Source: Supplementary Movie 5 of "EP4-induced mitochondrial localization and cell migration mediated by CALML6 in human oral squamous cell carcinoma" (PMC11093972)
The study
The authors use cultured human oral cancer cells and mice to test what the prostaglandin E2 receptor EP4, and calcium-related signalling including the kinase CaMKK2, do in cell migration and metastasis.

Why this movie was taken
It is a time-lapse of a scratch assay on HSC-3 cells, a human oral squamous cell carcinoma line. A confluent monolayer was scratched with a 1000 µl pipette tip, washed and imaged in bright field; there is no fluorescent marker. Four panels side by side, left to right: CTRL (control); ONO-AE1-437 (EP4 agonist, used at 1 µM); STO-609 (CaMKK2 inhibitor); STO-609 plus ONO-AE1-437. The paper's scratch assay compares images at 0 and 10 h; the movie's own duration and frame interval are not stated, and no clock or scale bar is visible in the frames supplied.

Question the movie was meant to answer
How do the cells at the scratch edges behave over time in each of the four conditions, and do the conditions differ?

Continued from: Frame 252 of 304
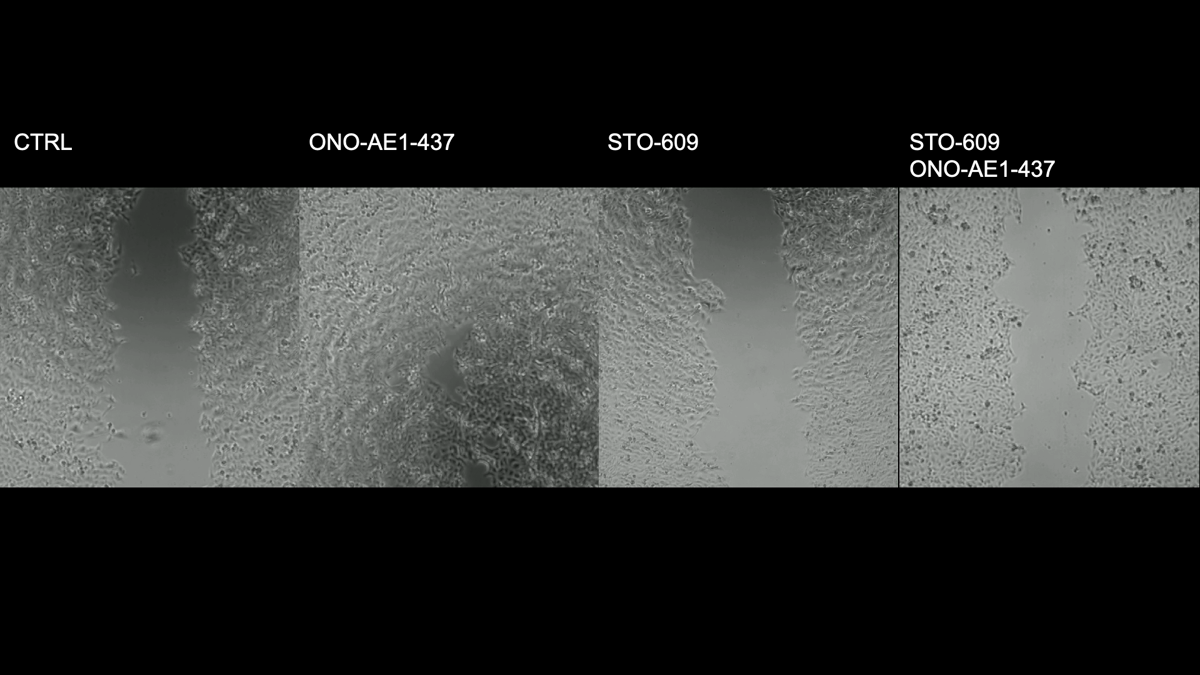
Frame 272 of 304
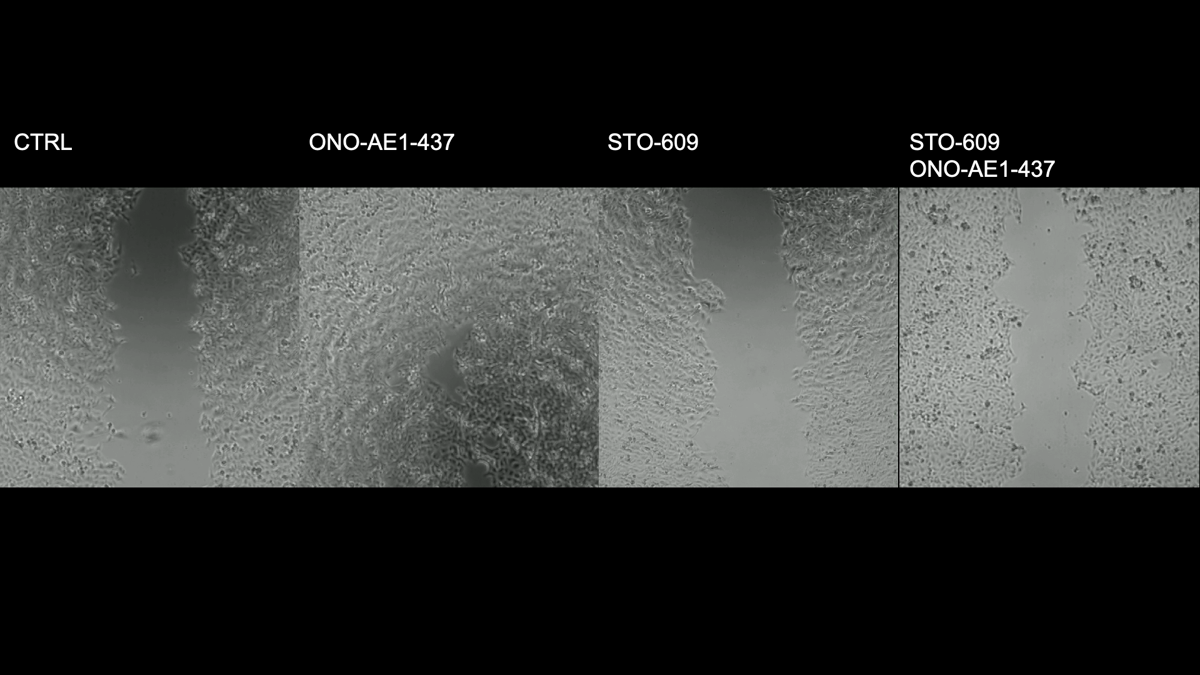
The HSC-3 sheets show no visible change in any condition. The agonist-treated sheet keeps the same unsealed pocket and the same remnant at the field's edge, and in the combined treatment every projection and the cells behind the margin stay in place.

Contact inhibition could quiet the fused agonist sheet, but it would not freeze control and STO-609 cells that still face open substrate. Probably the movie is holding an image, perhaps its last, so this is not evidence that migration stopped or that the pocket cannot close.

The held state makes a useful comparison: agonist-treated cells have closed all but a few percent of their wound, control cells about two-fifths, STO-609 cells about a third and combined-treatment cells nearly half. That supports CaMKK2-dependent EP4 enhancement of sheet advance, within one field per condition. STO-609 alone closes least, as slight slowing of basal migration would predict, but the combination closes at least as much as control, so that slowing is insecure and some EP4 effect may survive the inhibitor.

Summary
HSC-3 cells close a scratch as joined sheets: edge cells crawl into free space and followers move with them, presumably pulled through junctions. No clock is shown, so times are frame numbers. The movie holds only 15 distinct images, each for about 15 frames; the first stays until frame 54 and the last from frame 252.

By frame 55 all four gaps have narrowed by about a tenth. From about frame 86 to 121 control, STO-609 and combined-treatment sheets nearly pause, then resume slowly. Agonist-treated sheets never pause: both margins advance in every image, form lobes, nearly meet by frame 212 and fuse by frame 252, leaving a pocket and a remnant at the field's edge. At the end agonist-treated cells have closed all but a few percent of the gap, control cells about 40%, STO-609 cells about a third and combined-treatment cells about 45%.

EP4 can raise cAMP, and in oral cancer cells it has been linked to calcium entry through Orai1 and to the calmodulin-like protein CALML6 [PMC7273839, PMC12859506]. CaMKK2 may relay such signals to sustain traction or coordination. The movie shows only migration.

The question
Only agonist-treated cells nearly close the wound. Adding STO-609 removes most of this gain and leaves the combination close to control, even slightly ahead. STO-609 alone closes least, so the combination's lead over it may be field variation or a residual EP4 effect.

The descriptive answer is clear: frames 1, 121, 212 and 272 show the divergence. Companion movies agree: the agonist leaves a smaller gap in control-shRNA sheets (about 13% against 61%, and 24% against 47%) but adds nothing after CaMKK2 knockdown (29% against 28%), although knockdown sheets without agonist closed more than their control. The mechanism is only partly answered: there is one field per condition, the interval is unknown, and STO-609 also inhibits PIM3, CK2 and other kinases [PMC7024175]. Small differences among the three open wounds should not be interpreted.

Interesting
First, protrusion and closure separate. Control and combined-treatment edges carry pointed or thin projections at frame 212 yet gain less ground than agonist-treated edges, and only the agonist carries cells through the early pause. EP4 may stabilise adhesion or align followers rather than start protrusion. Moderately sure; test with traction-force microscopy and labelled actin and paxillin.

Second, agonist-treated cells stay collective, and a small hole behind one margin (around frames 192–252) travels forward, enlarges and then shrinks. Single cells seem to separate instead from the slower control and combined-treatment edges. EP4 may accelerate the sheet without dissolving junctions, while tension opens weak spots. Fairly sure of collective movement, less of tension; test with E-cadherin imaging, laser cuts and myosin inhibition.

Third, dark compact bodies roughly double on the combined-treatment sheet. They could be rounded dividing cells, dying cells or settled debris. Drug toxicity is a weak explanation, because they increase at least as much in untreated control-shRNA sheets of the knockdown movie, and STO-609 alone shows far fewer. Low confidence, because focus differs; test with viability dyes, cleaved caspase-3 and phospho-histone H3.

